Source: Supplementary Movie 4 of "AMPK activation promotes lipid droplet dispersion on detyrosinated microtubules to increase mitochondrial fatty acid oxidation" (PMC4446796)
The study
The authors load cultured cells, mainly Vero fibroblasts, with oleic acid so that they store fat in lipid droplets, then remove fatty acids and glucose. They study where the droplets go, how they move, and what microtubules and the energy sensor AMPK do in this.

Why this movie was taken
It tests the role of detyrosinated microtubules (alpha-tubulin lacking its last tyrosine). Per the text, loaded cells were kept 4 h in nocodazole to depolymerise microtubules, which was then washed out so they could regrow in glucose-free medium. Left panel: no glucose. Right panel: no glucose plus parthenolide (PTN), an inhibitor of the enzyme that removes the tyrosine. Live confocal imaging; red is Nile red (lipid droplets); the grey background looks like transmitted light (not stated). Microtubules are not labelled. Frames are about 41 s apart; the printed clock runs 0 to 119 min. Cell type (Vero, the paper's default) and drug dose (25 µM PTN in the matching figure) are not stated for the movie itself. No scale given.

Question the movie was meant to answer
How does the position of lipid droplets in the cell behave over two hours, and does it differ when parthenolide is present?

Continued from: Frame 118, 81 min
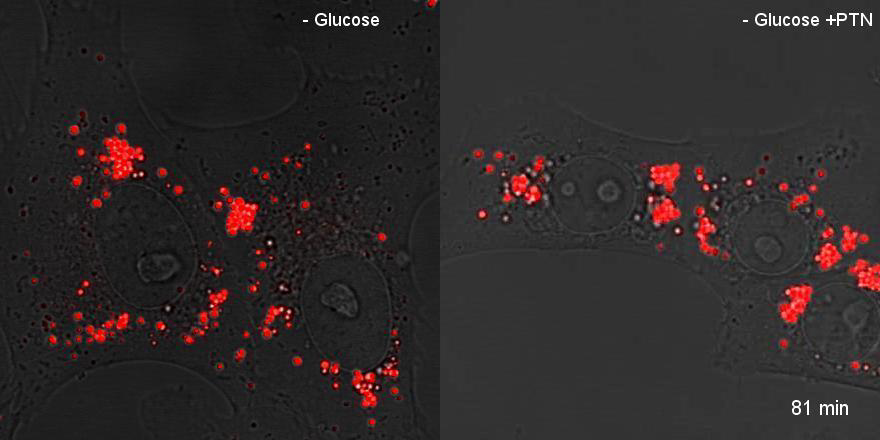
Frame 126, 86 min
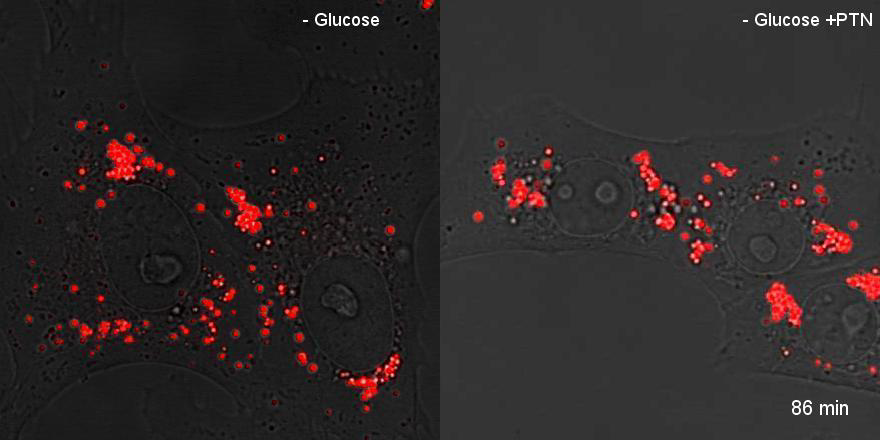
Without parthenolide, the cells scatter fat held between and below the two nuclei while packing other droplets together. The group beside the lower nucleus comes apart by 83 min and ends as singles and short rows, while small groups under the upper nucleus loosen into droplets spread across the space between the nuclei. Motor pulling could explain this. The store between the nuclei stretches again from 84 min without clearly breaking, and the loosened cluster beneath the lower nucleus repacks by 86 into a crescent against it, so recapture remains strong: the number of single and paired droplets, about 50, has not risen.

Parthenolide-treated cells reverse their latest split: the two groups beside the middle nucleus fuse by 83 min and stay together, loosening only slightly. The column near the leftmost nucleus joins, draws into an oblique file, then breaks by 86, although droplets lacking clear Nile red signal suggest some height change. The clump over the lowest nucleus changes shape but stays packed. Short-range transport therefore persists with the drug, and local scattering without it has not widened the overall difference.

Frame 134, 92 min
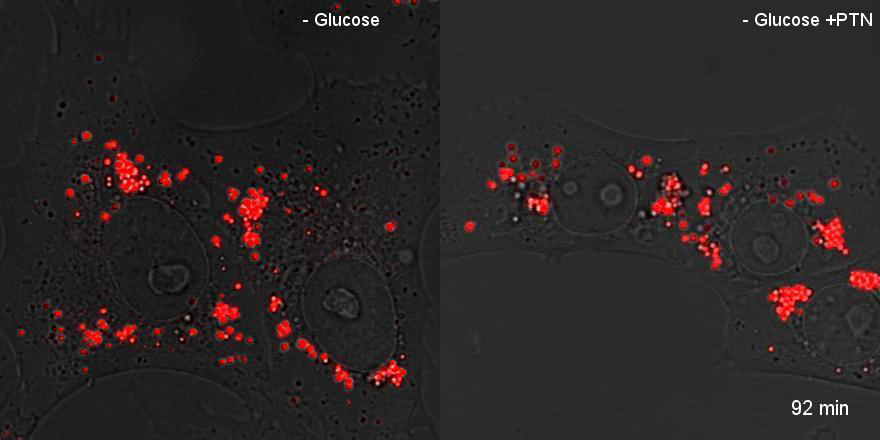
Without parthenolide, the cells recapture some of the droplets just scattered between the nuclei while splitting fat stores elsewhere. The loose droplets beneath the upper nucleus curl into a ring near 88 min, open again, and gather into a clump by 92, so their scattering led to no lasting outward transport. Beneath the lower nucleus, the crescent parts by about 88 min, and droplets along that edge end as a broken file following the nucleus; a shared track or nuclear confinement could align them. The store between the nuclei extends a lower lobe from 90 min and sheds a few singles.

Parthenolide-treated cells also loosen the group left of the leftmost nucleus into singles, some paler and perhaps at another height. The adjacent column joins into one oblique mass, then breaks by 91. Beside the middle nucleus, the cluster opens briefly and repacks by 90, while the clump over the lowest nucleus stays dense. The dispersal difference therefore narrows slightly.

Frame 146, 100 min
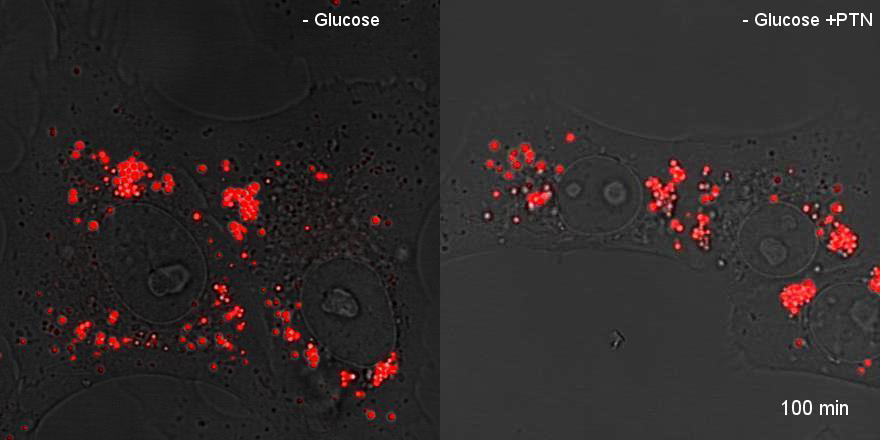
Without parthenolide, the cells reopen a fat store they had just recaptured, so clumping here is reversible within minutes. The clump beneath the upper nucleus, compact at 92 min, loosens from about 97 and by 100 is spread into singles and short rows. Along the lower nucleus, the file breaks into groups by 95 min, almost re-forms near 98, then parts again, while a few droplets move out beyond the nuclear edge and remain there at 100. Motors pulling outward could free these, but adhesion still holds the larger stores: the one between the nuclei stretches near 95 min and repacks, and the topmost cluster draws out along the top of its nucleus near 98, then rounds up.

Parthenolide-treated cells loosen too. The column beside the middle nucleus fragments, though paler droplets suggest some height change, and its neighbour stretches by 97 min and opens into small groups. The clump over the lowest nucleus extends an arm near 99 min and retracts it by 100. Large clusters lose ground to a similar degree in both conditions, so the dispersal difference does not widen here.

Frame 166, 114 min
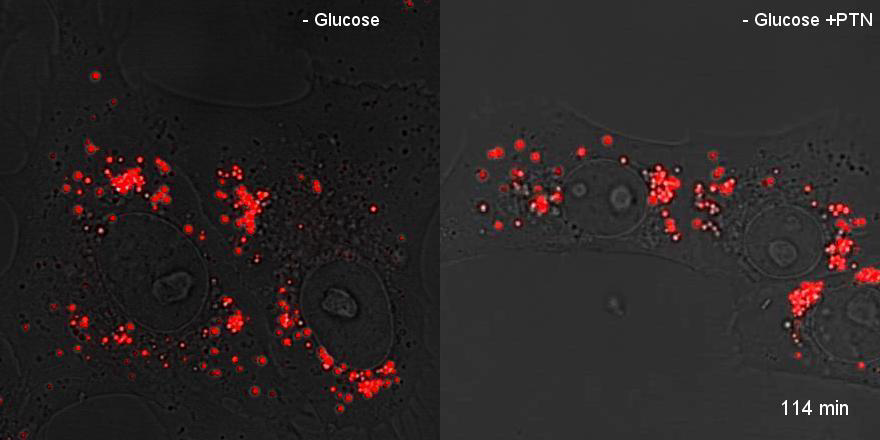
Without parthenolide, the cells now loosen their two largest remaining fat stores. The topmost cluster, which has been shrinking since about 65 min, sheds more droplets around its edge, leaving a smaller core ringed by singles and small groups at 114 min; these stay close by, so the store opens rather than moves away. The store between the nuclei lengthens by 107 min, splits off a side group by 112, and ends loose and branched. Repeated motor pulling along different tracks would explain this, although some droplets may have left the focal plane. Recapture persists: droplets beneath the upper nucleus stay scattered until about 109 min, then some form a clump, while those below the lower nucleus spread outward by 105, bunch by 109 and partly reopen.

Parthenolide-treated cells also stretch the cluster beside the middle nucleus along its edge, and the column near the leftmost nucleus compacts, then loosens late. The clump over the lowest nucleus extends a thin tail by 109 min but keeps its packed core. More single droplets appear in both conditions, although with the drug much fat has lost clear Nile red signal, probably by leaving the focal plane, which makes its count less certain.

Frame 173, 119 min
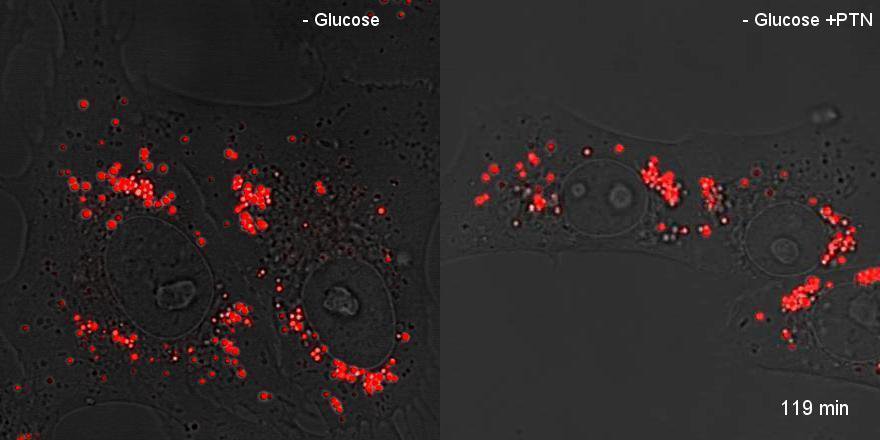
Without parthenolide, the cells end the two hours still pulling their fat stores apart, with recapture continuing alongside. The topmost cluster draws into an oblique row by about 116 min as its core reconnects with nearby pieces, with singles still around it. The compact group beneath the upper nucleus opens from 117 min into smaller groups leading outward, as expected if motors repeatedly overcome droplet adhesion. The store between the nuclei nearly splits at 116 min, then regathers, and droplets under the lower nucleus collect into a crescent, leaving one small group outside.

Parthenolide-treated cells also stretch their clusters: those beside the leftmost and middle nuclei become files along the nuclear edges, and the dense clump over the lowest nucleus elongates from 116 min as a droplet appears farther out, probably released from it. Over two hours, single and paired droplets rise from about 32 to 59 without the drug and from 10 to 20 with it: more are freed in number without parthenolide, but the proportional gain is similar. Nor does stored fat end farther from the nuclei in either condition. Detyrosinated tracks may aid release, but unequal starts, few cells and the drug's other targets leave that unproven.

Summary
Starved cells usually release fatty acids from lipid droplets for mitochondria to burn, and droplets spread along microtubules may supply them better. Here, cells recovering from nocodazole begin with stored fat in tight clusters, many beside nuclei. By 5 min both conditions remodel them: clusters stretch into files, split, shed singles and fuse again, often within minutes. In a companion movie from the same paper, clusters kept in nocodazole barely change in an hour, so this activity probably means that microtubules have regrown and motors pull against droplet adhesion, though tracks and motors are unlabelled.

Without parthenolide, transport first also gathers fat: three clusters above the upper nucleus fuse by 11 min. Singles then increase, mostly between about 17 and 40 min and again after 100. The topmost store shrinks from about 65 min, but its droplets stay close and it ends as a loose row, while fat beneath the lower nucleus regathers into a crescent. With parthenolide, clusters join and split at new places (55 min) and loosen more slowly. The clump over the lowest nucleus sheds little and stays packed until it elongates after 116 min. Most fat remains near nuclei in both.

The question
The movie answers partly. Droplets alternate between release and clustering for two hours, and clusters slowly loosen in both conditions. Single and paired droplets rise from about 32 to 59 without parthenolide and from 10 to 20 with it; their share of the visible fat rises from about 17 to 39% and from 8 to 22%. Untreated cells thus free more droplets, but they began with more, and both roughly double. Position changes less than packing: average distance from the nearest nuclear edge falls slightly without the drug, from about 0.45 to 0.37 nuclear widths, partly because one nucleus moves among its droplets, and stays level with it. Neither condition shows net outward dispersal. Other cells given parthenolide after nocodazole washout had much less detyrosinated tubulin (PMC12219771), so a role for detyrosinated microtubules in release remains possible, but local movement survives parthenolide. A few cells with unequal starts, unlabelled microtubules and other drug targets prevent a firm conclusion. Visible fat also falls by about a third with the drug, against a sixth without, probably mostly as droplets leave the focal plane, which weakens the comparison.

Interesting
The upper nucleus without parthenolide travels about one nuclear width until it lies beside the lower nucleus, and the topmost cluster follows. The untreated lower nucleus hardly moves, whereas the parthenolide-treated nuclei shift by about a third to half a width, so this looks like one cell's movement rather than a drug effect. The displacement is clear, its cause unknown. Tracking many nuclei, with tyrosine-removing enzyme knockdown, would test it; droplets should be measured relative to nuclei.

Droplets pack repeatedly, yet most remain distinct. This suggests reversible tethering without fusion. I am fairly confident of the regrouping, less of absent fusion at this resolution. Droplet volume tracking in three dimensions, with depletion of candidate coat or tether proteins, could test it.

A granular zone beside the untreated lower nucleus, with faint Nile red signal, holds few large droplets throughout, although they gather at its border. Crowded organelles, perhaps Golgi or mitochondria, may exclude clusters. The pattern is moderately clear, the identity a guess. Organelle and centrosome markers would settle it.

